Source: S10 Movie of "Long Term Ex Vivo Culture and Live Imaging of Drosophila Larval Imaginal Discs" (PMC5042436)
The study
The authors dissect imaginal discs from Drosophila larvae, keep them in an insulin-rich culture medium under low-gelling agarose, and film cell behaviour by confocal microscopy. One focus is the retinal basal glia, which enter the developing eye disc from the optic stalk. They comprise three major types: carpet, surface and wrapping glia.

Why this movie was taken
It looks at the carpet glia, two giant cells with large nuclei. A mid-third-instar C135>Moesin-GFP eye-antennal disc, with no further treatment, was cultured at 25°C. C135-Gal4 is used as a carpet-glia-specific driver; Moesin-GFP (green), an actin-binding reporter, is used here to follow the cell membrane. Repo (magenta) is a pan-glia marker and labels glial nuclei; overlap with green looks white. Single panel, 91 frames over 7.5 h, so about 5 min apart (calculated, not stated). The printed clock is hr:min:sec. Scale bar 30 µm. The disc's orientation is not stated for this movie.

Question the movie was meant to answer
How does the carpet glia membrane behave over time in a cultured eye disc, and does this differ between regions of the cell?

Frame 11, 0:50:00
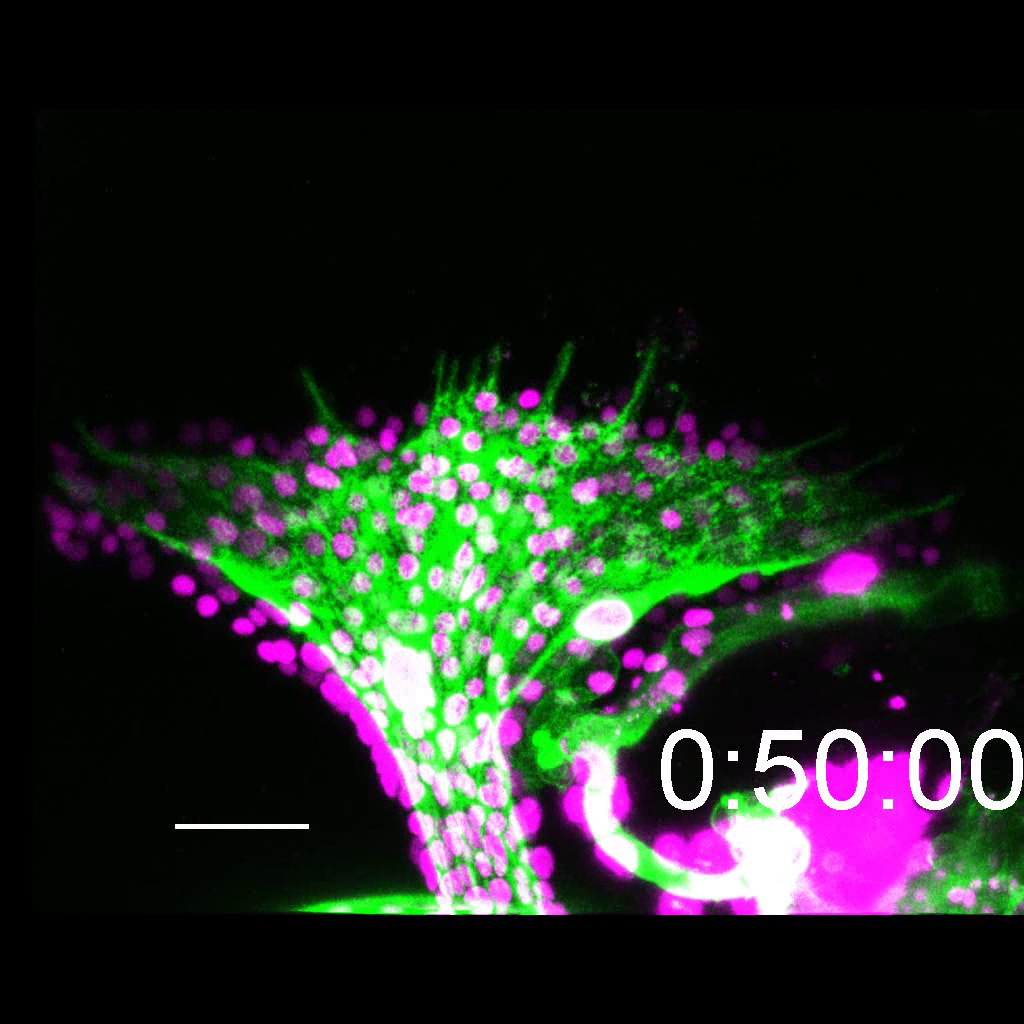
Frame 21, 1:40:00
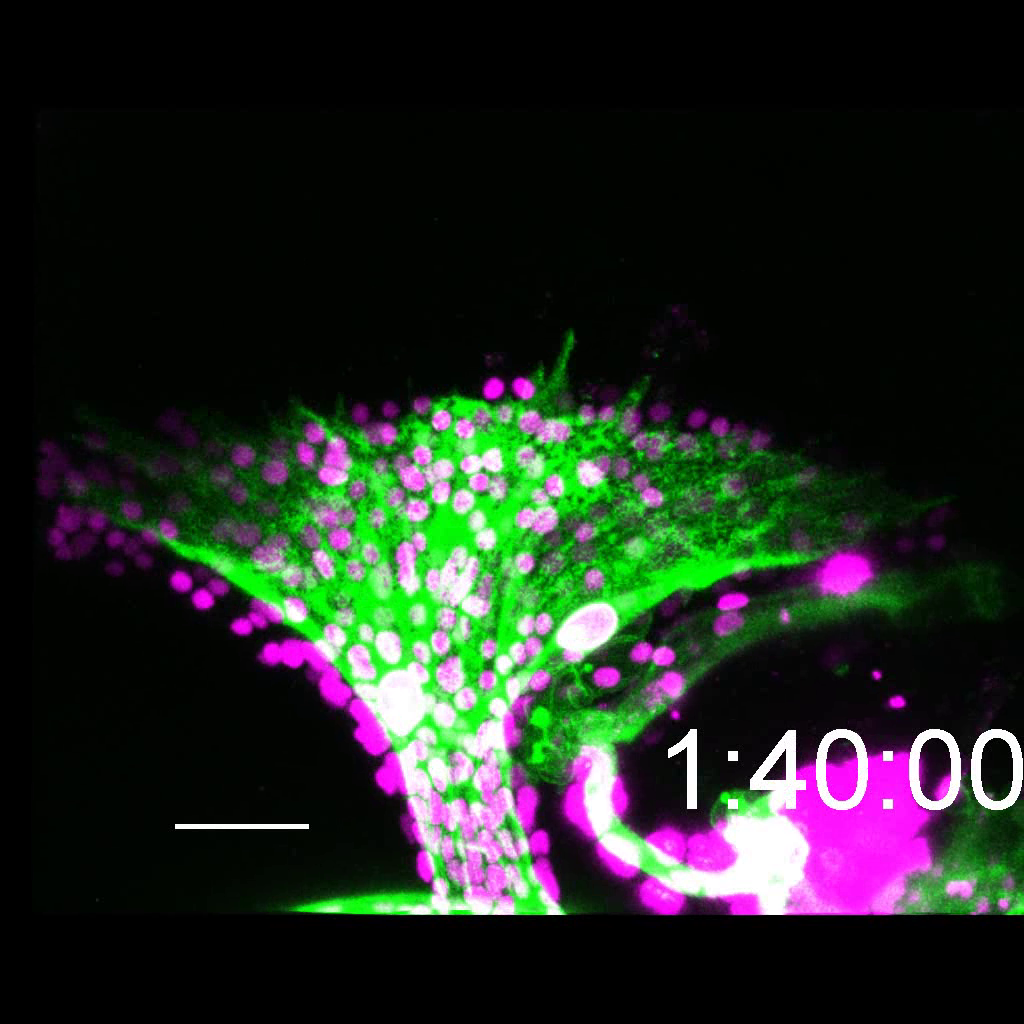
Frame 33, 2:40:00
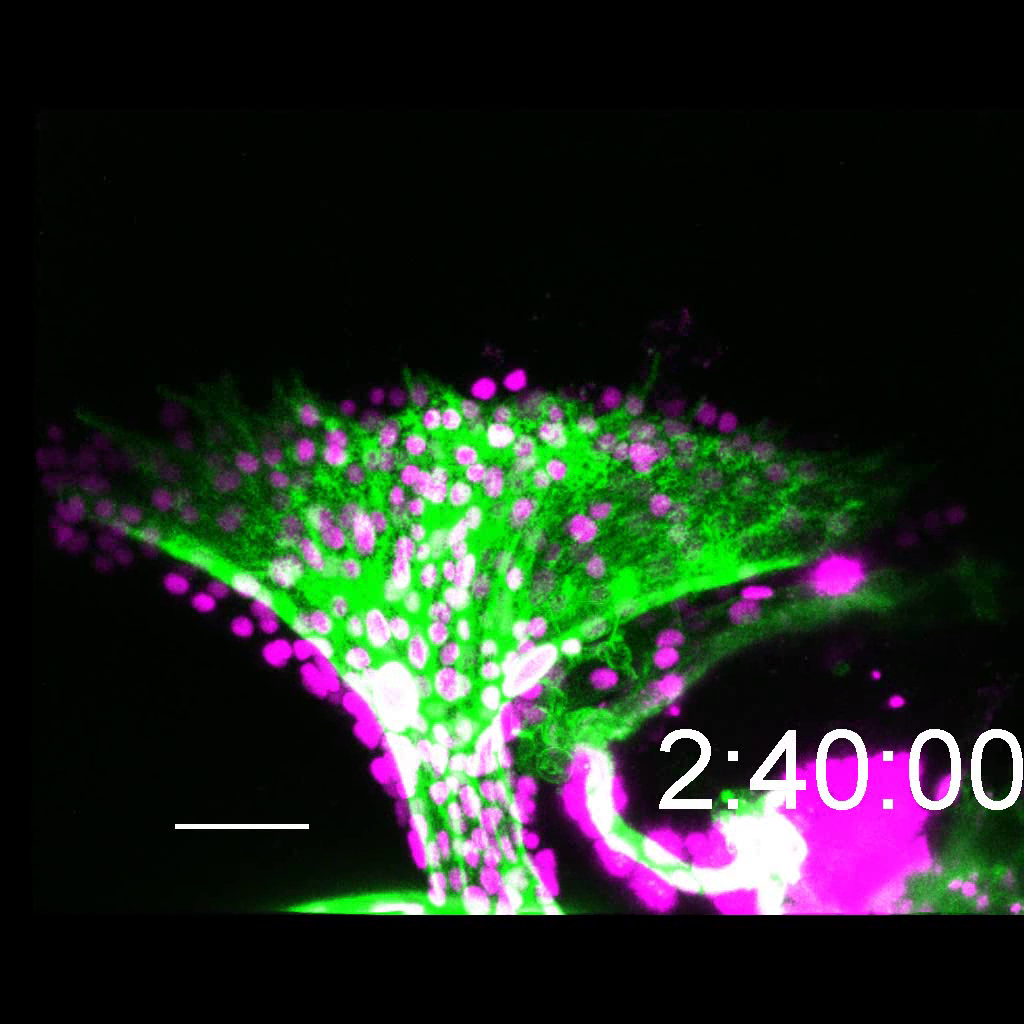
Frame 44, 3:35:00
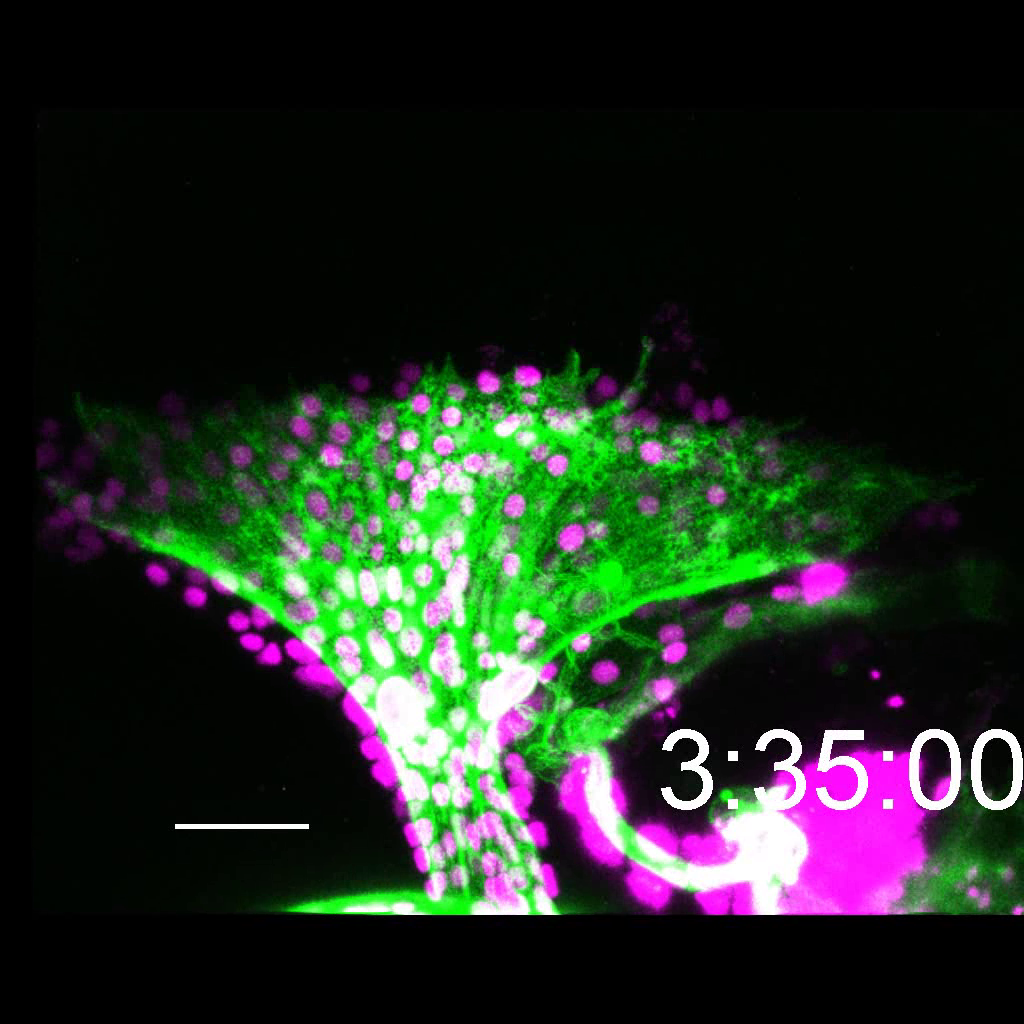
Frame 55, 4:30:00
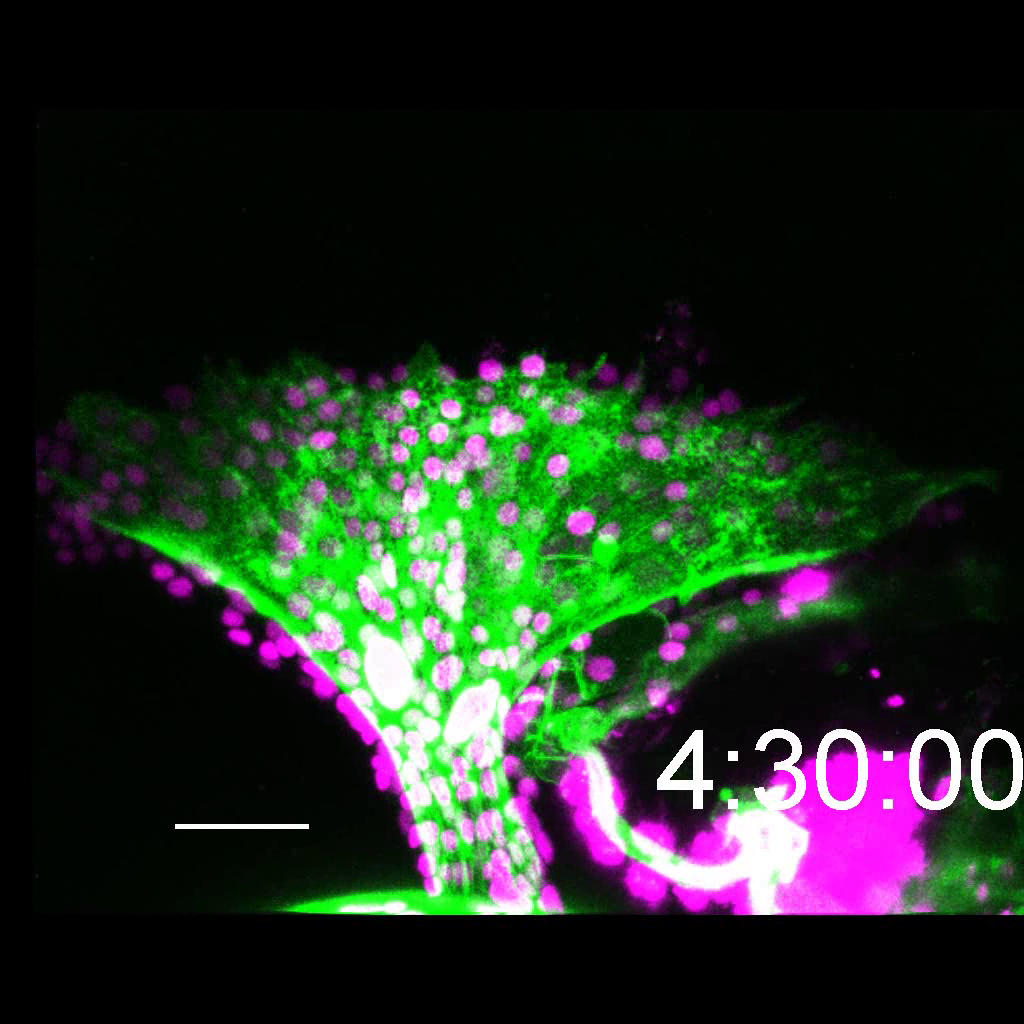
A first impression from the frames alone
A giant carpet nucleus travels about 30 µm backward, against the advancing front, changing from oval to spindle to plump. Seen: the nucleus slides stalkward along the smooth flank border, narrows to a spindle near 2:30-2:45, plumps again by about 4:00 and then stays in the stalk mouth. The sheet front advances over the same period and nearby flank tissue stays put. Inference: directed nuclear positioning inside one very large cell, with deformation either by pulling along the border or by squeezing at the neck. The spindle shape appears before the nucleus is fully inside the crowded neck, which leaves pulling plausible.

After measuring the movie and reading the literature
A giant glial nucleus travels back, then stops
In one cultured fly eye disc, the nucleus of a very large glial cell slid about 40 µm back toward the optic stalk in about three hours, narrowing on the way, while neighbouring nuclei and the visible cell sheet around it did not move with it.

A carpet glial cell spreads a thin sheet over half of the fly eye disc but has one giant nucleus. In this movie one of the two carpet nuclei changes place dramatically. It first drifts outward along the disc edge, turns at about 1:15-1:20, and slides back toward the optic stalk for about three hours: 40 µm net over frames 16-55, 32 µm in the window the first reader named. It then nearly stops.

The stalkward run is one event: 1 of 6 carpet nuclei in 3 discs. No test of its cause is possible here, and its direction did not repeat.

The motion itself is real. In a fast stretch it covers 8 µm in 25 minutes while 23 nearby nuclei have a median of zero along its path. Green sheet texture, including the border band, moves about 1 µm the opposite way per interval; that method underestimates motion (it recovered 14 of 25 µm in the positive control), so it is support, not proof. The front advances 19.5 µm overall but is almost still during the fastest nuclear run.

The nucleus also narrows, from an aspect ratio of about 1.6 to about 3, with a tapered leading end before the crowded neck. The measure is noisy, and tilting of a flat nucleus in a projected image may contribute. Later it widens, becomes a teardrop, and is round only near 6:00.

The best reading is that the nucleus moves inside a largely stationary cell. Hidden sliding of the basal cell body remains possible. Pulling is plausible from the taper but untested. A green body passing the other way reaches the nucleus only after it has begun to move.

In S11 one carpet nucleus moves outward along the flank band by 17-27 µm, depending on the tracker, while 13 features of the same cell move a median of 2 µm. The other nucleus's earlier entry into that disc is partly shared with moving tissue. In S6 most nuclear movement is shared with the surroundings, which agrees with the paper's statement that carpet nuclei move little. S7 seems to be the same disc as S6.

The source paper describes only the membrane in S10. It reports up-and-down nuclear migration for wrapping glia, as does a later paper. Fixed-tissue work places carpet nuclei in the stalk, then beside it, and cites a pupal return. I found no report of a mid-larval reversal, though older key papers were not available. It is a new case of a known kind, from one nucleus in culture.

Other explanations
1. Stage drift or local tissue flow: excluded as the main cause, <3%.

2. Retraction or sliding of the whole cell body: front and border do not retreat and texture does not follow, but the matcher underestimates motion, the green is partly saturated and the image is projected; 0.15.

3. Passive squeezing or pushing by neighbours or the neck: narrowing starts at frames 25-28, before the neck. May explain the later teardrop (57-69). About 0.25 for shape, 0.1 for motion.

4. Tilt of a flattened nucleus seen in projection: interior area falls 64 to 37 µm², so not excluded; 0.35 as contributor to shape, does not explain displacement.

5. A bright green round body, possibly a haemocyte or debris, crawls the other way and overlaps the nucleus at about frames 20-24. The nucleus starts at 16-17, before contact, against a push; an indirect effect is possible, 0.1.

6. Culture or light-induced response, or a premature pupal return of carpet glia: no uncultured live control. The S1 Table row for this medium lists no added ecdysterone, which argues weakly against a pupal programme. The culture supports ommatidial rows and glial numbers at 6 h but not disc growth in the long term (Fig 1). 0.3 for some culture effect.

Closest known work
NEAREST: PMC5042436 (source, opened): wrapping-glia nuclei migrate up and down along axons in cultured eye discs; Fig 6G shows backward runs of tens of µm. Same: long retrograde travel of a glial nucleus in the same tissue. Differs: different glial type; for carpet glia it states little movement.

PMC6107658 (opened, passages): wrapping-glia nucleus moves up and down within the cell. Same behaviour, different cell; no carpet nucleus in the passages seen.

PMC5796731 (opened, passages): fixed discs; large Hb-positive carpet nuclei go from stalk into disc in L2-L3 and flank the stalk at late L3; cites pupal return through the stalk. Same nuclei and route; no live reversal.

PMC6449730 (opened, passages): carpet nuclei stay bilateral at the posterior margin while membrane extends; return to brain in pupae. Separation of nucleus and front already known.

PMC7595039 (opened, passages): lineage; no carpet nuclear movement in the passages read.

PMC8356022 (abstract opening only): dynein-dependent nuclear translocations in mouse photoreceptors.

LEFT AS NEW: one live mid-L3 retrograde run of a carpet nucleus with narrowing. Silies 2007, Choi and Benzer 1994 and Edwards 2012 were seen only as cited, so an earlier report is possible.

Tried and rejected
Drift and flow: rejected. Outer Repo outline as shape measure: dropped after about frame 31, replaced by the dim interior, itself unreliable after about 37. Left S11 nucleus as a clean repeat: dropped, since nearby tissue features move too. S6 as a repeat: dropped; movement is mostly shared with surroundings. S7 as an independent disc: dropped; it matches S6 at equal times (0.77, 0.69, 0.63) better than at mismatched times (0.42-0.49). Left nucleus in S10: no comparable sustained run, tracker noisy. Push by the green body: motion precedes contact. 'Against the advancing front': true over the whole movie, but the front is almost still during the fastest run. The S10 part of a check failed on memory and was redone in a check. S11 scale is read by eye (20 µm about 115 px); the legend says 50 µm but the printed bar in the movie says 20 µm.

